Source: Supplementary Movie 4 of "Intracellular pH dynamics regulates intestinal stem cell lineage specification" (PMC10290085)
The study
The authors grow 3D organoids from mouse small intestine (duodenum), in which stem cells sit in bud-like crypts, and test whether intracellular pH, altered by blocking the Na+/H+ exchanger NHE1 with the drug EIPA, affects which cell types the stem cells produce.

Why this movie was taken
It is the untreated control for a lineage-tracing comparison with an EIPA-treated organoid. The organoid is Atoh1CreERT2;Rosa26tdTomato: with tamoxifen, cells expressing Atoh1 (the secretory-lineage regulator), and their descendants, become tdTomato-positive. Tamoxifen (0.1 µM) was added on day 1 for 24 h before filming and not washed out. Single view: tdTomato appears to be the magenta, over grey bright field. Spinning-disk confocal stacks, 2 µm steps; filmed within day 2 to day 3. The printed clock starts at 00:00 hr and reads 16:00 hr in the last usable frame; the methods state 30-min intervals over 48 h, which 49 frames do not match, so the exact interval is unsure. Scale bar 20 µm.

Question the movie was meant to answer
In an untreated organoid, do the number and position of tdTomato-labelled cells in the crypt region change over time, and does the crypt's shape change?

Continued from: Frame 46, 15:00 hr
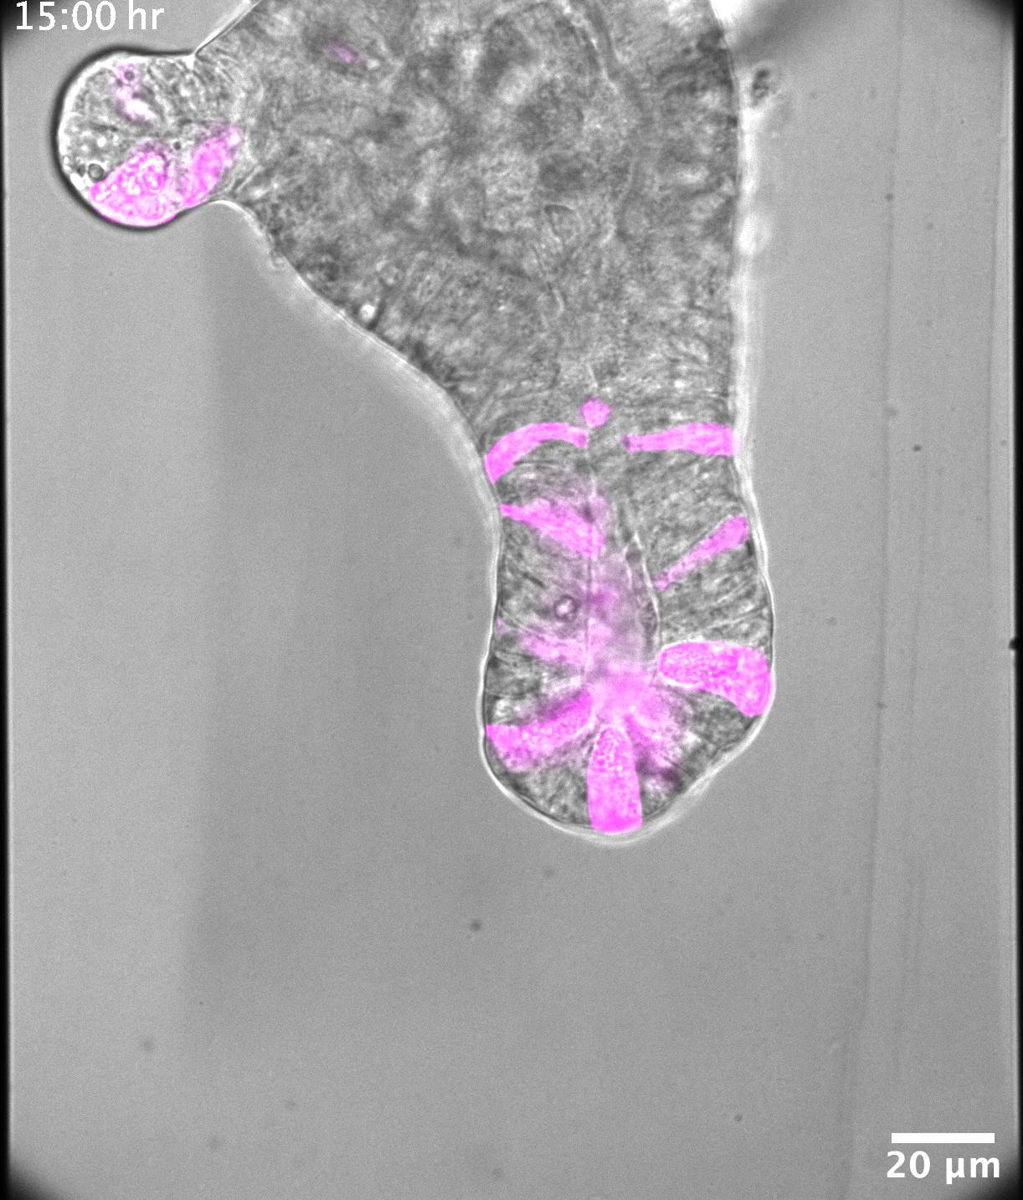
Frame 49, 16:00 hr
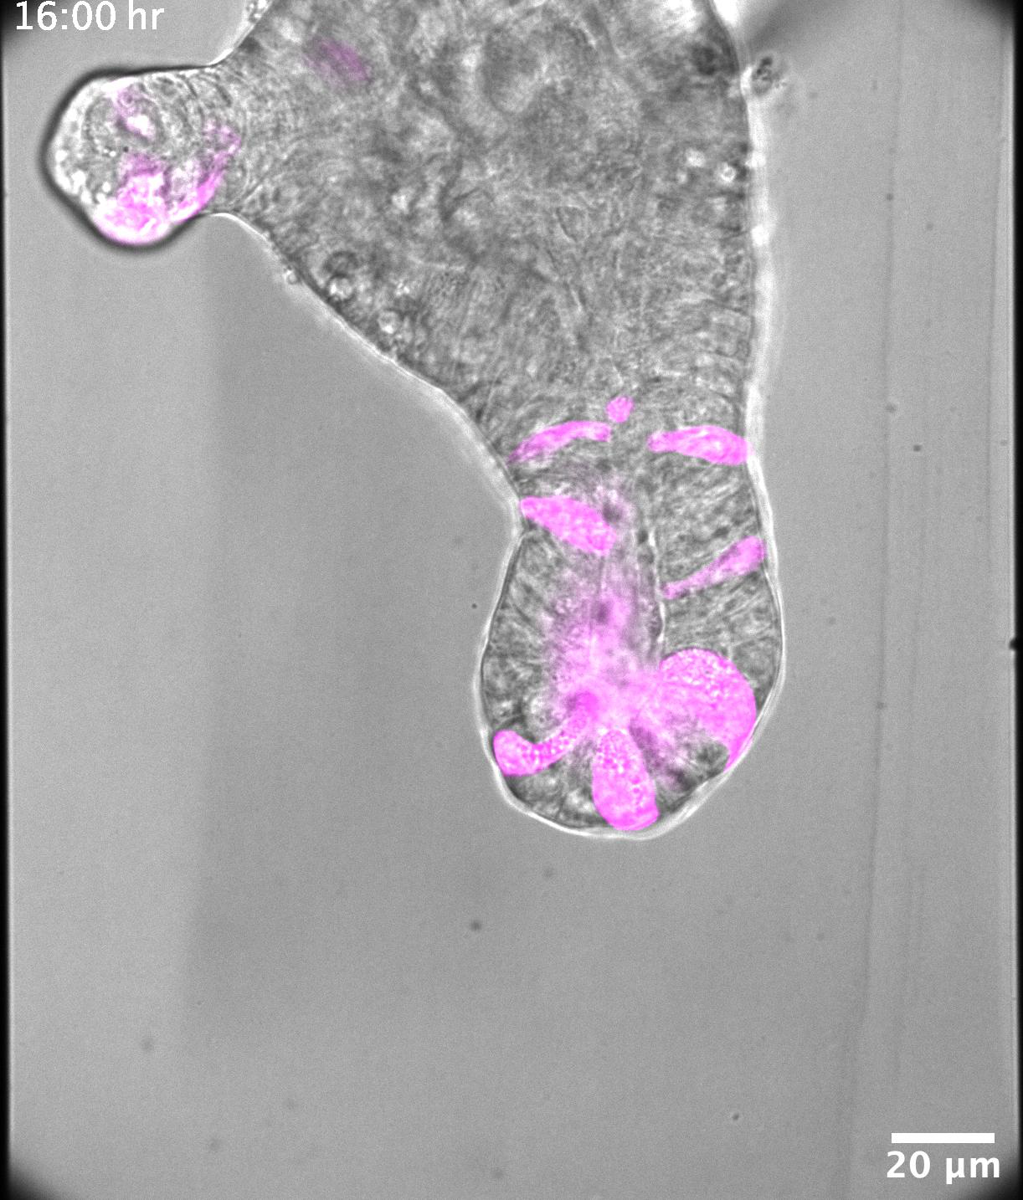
The crypt bulb is rounding out while its neck tightens: the left crease deepens from 15:40, the bulb is about 2–3 µm wider, and the base does not advance. The straight tube seen at 15:00 was therefore transient. Contraction around the neck or luminal swelling could do this, though a turning bud remains possible.

The presumed Paneth cells deform around unlabelled neighbours. The right one bends into an arch over a rounded cell by 15:40, then becomes a broad, granule-filled dome by 16:00. Doubling in profile within 40 minutes is too fast for growth, so its broader face, or a second labelled cell behind it, has probably entered the section. The left wedge thins apically and curls, its granules lined up in the narrow part toward the lumen. The slender right-hand cell stops brightening.

The labelled neck cells keep their order, and no division is seen. Over the movie, labelled tissue grows from about 13% to 23% of the crypt section when similarly sharp sections at the start and end are compared. That fits the crypt producing more secretory-lineage cells, with one probable division near 05:00, but rotation could inflate the gain. Beneath the reversible creasing, the neck cells end about 77 µm from the base, against about 60 µm at 04:20, so the crypt kept lengthening.

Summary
The crypt keeps renewing its epithelium: in normal gut, basal stem cells lie among Paneth cells, and their daughters move toward the neck as Notch and Atoh1 set absorptive or secretory fate. tdTomato permanently marks cells that expressed Atoh1 under tamoxifen, and their descendants. At 00:00 the pinched crypt held few labelled cells. Between 04:40 and 05:20 a labelled neck cell rounded and apparently split. Its presumed daughters became columnar and, by 10:00, reached opposite sides of the neck.

Over the same hours the crypt lengthened steadily: labelled neck cells lay about 60 µm from the base at 04:20, 70 µm at 08:20 and 77 µm at 16:00. That fits tissue being added between them, probably by unlabelled progenitors, though tilting could contribute. From 08:00 the neck also creased and relaxed on alternating sides, possibly through uneven contraction or because the bud turned. Granule-filled, probably Paneth, cells stayed in the basal half and bent around unlabelled neighbours. Labelled tissue filled progressively more of the crypt, most clearly after 09:20.

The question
Yes for labelled tissue in view; only partly proven for cell number. Distinct labelled profiles in the crypt rise from about four or five (00:00) to six (04:20) and eight (10:00, 13:00, 16:00). Labelled area falls early as the focus shifts, then climbs almost continuously after 07:00. In similarly sharp sections it is roughly two to two-and-a-half times larger at the end, about 13% of the crypt section at 00:00 and 23% at 16:00, while individual cells are no brighter. This fits new secretory cells being produced, but most profiles appear within 20–40 minutes, too fast for new tdTomato, so a single view cannot separate new cells from cells entering focus. The suspected division is the best evidence of a true increase; a slender cell that brightens from 12:20 to 15:00 may be newly recombined. Labelled cells initially occupy the base and flanks; later they also occupy the neck, while basal ones remain. Shape does change: compared with 00:00, the crypt at 16:00 reaches about 20 µm farther, the bulb itself gains about 6 µm in length and width, and the creasing is reversible. One organoid cannot show an EIPA effect.

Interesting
1. A labelled neck cell probably divides near 05:00, and its two presumed daughters end on opposite sides of the neck. Atoh1-traced progenitors may thus amplify themselves before maturing, and their sisters can part, as about 30% do in other organoids (PMC5702049). I am fairly sure of the division, less of the separation, because chromosomes and depth are unseen. A histone reporter with full-stack tracking, plus EdU, would test this.

2. The right flank cell starts about 31 µm above the base and ends about 24 µm above it, while neck cells grow more distant. It looks smooth at 00:00 and granular by 15:00, in similarly sharp sections. It could be a maturing Paneth cell homing to the base; loss of EphB3 mislocalizes Paneth cells in mouse intestine (PMC4204899). My confidence is low to moderate: rotation or mistaken identity could mimic this. Three-dimensional tracking followed by lysozyme staining, with EphB3 loss, would test it.

3. The smaller bud projects steadily farther, by about 20 µm over the movie, and develops a clearer neck around labelled granular cells. It may be a young crypt growing around Paneth cells, whose appearance leads to the first crypt-like structures in other organoids (PMC7644937). I am moderately sure of the outgrowth, less of its cause. Volume measurements, Lgr5 and lysozyme markers, and Paneth-cell ablation would test it.

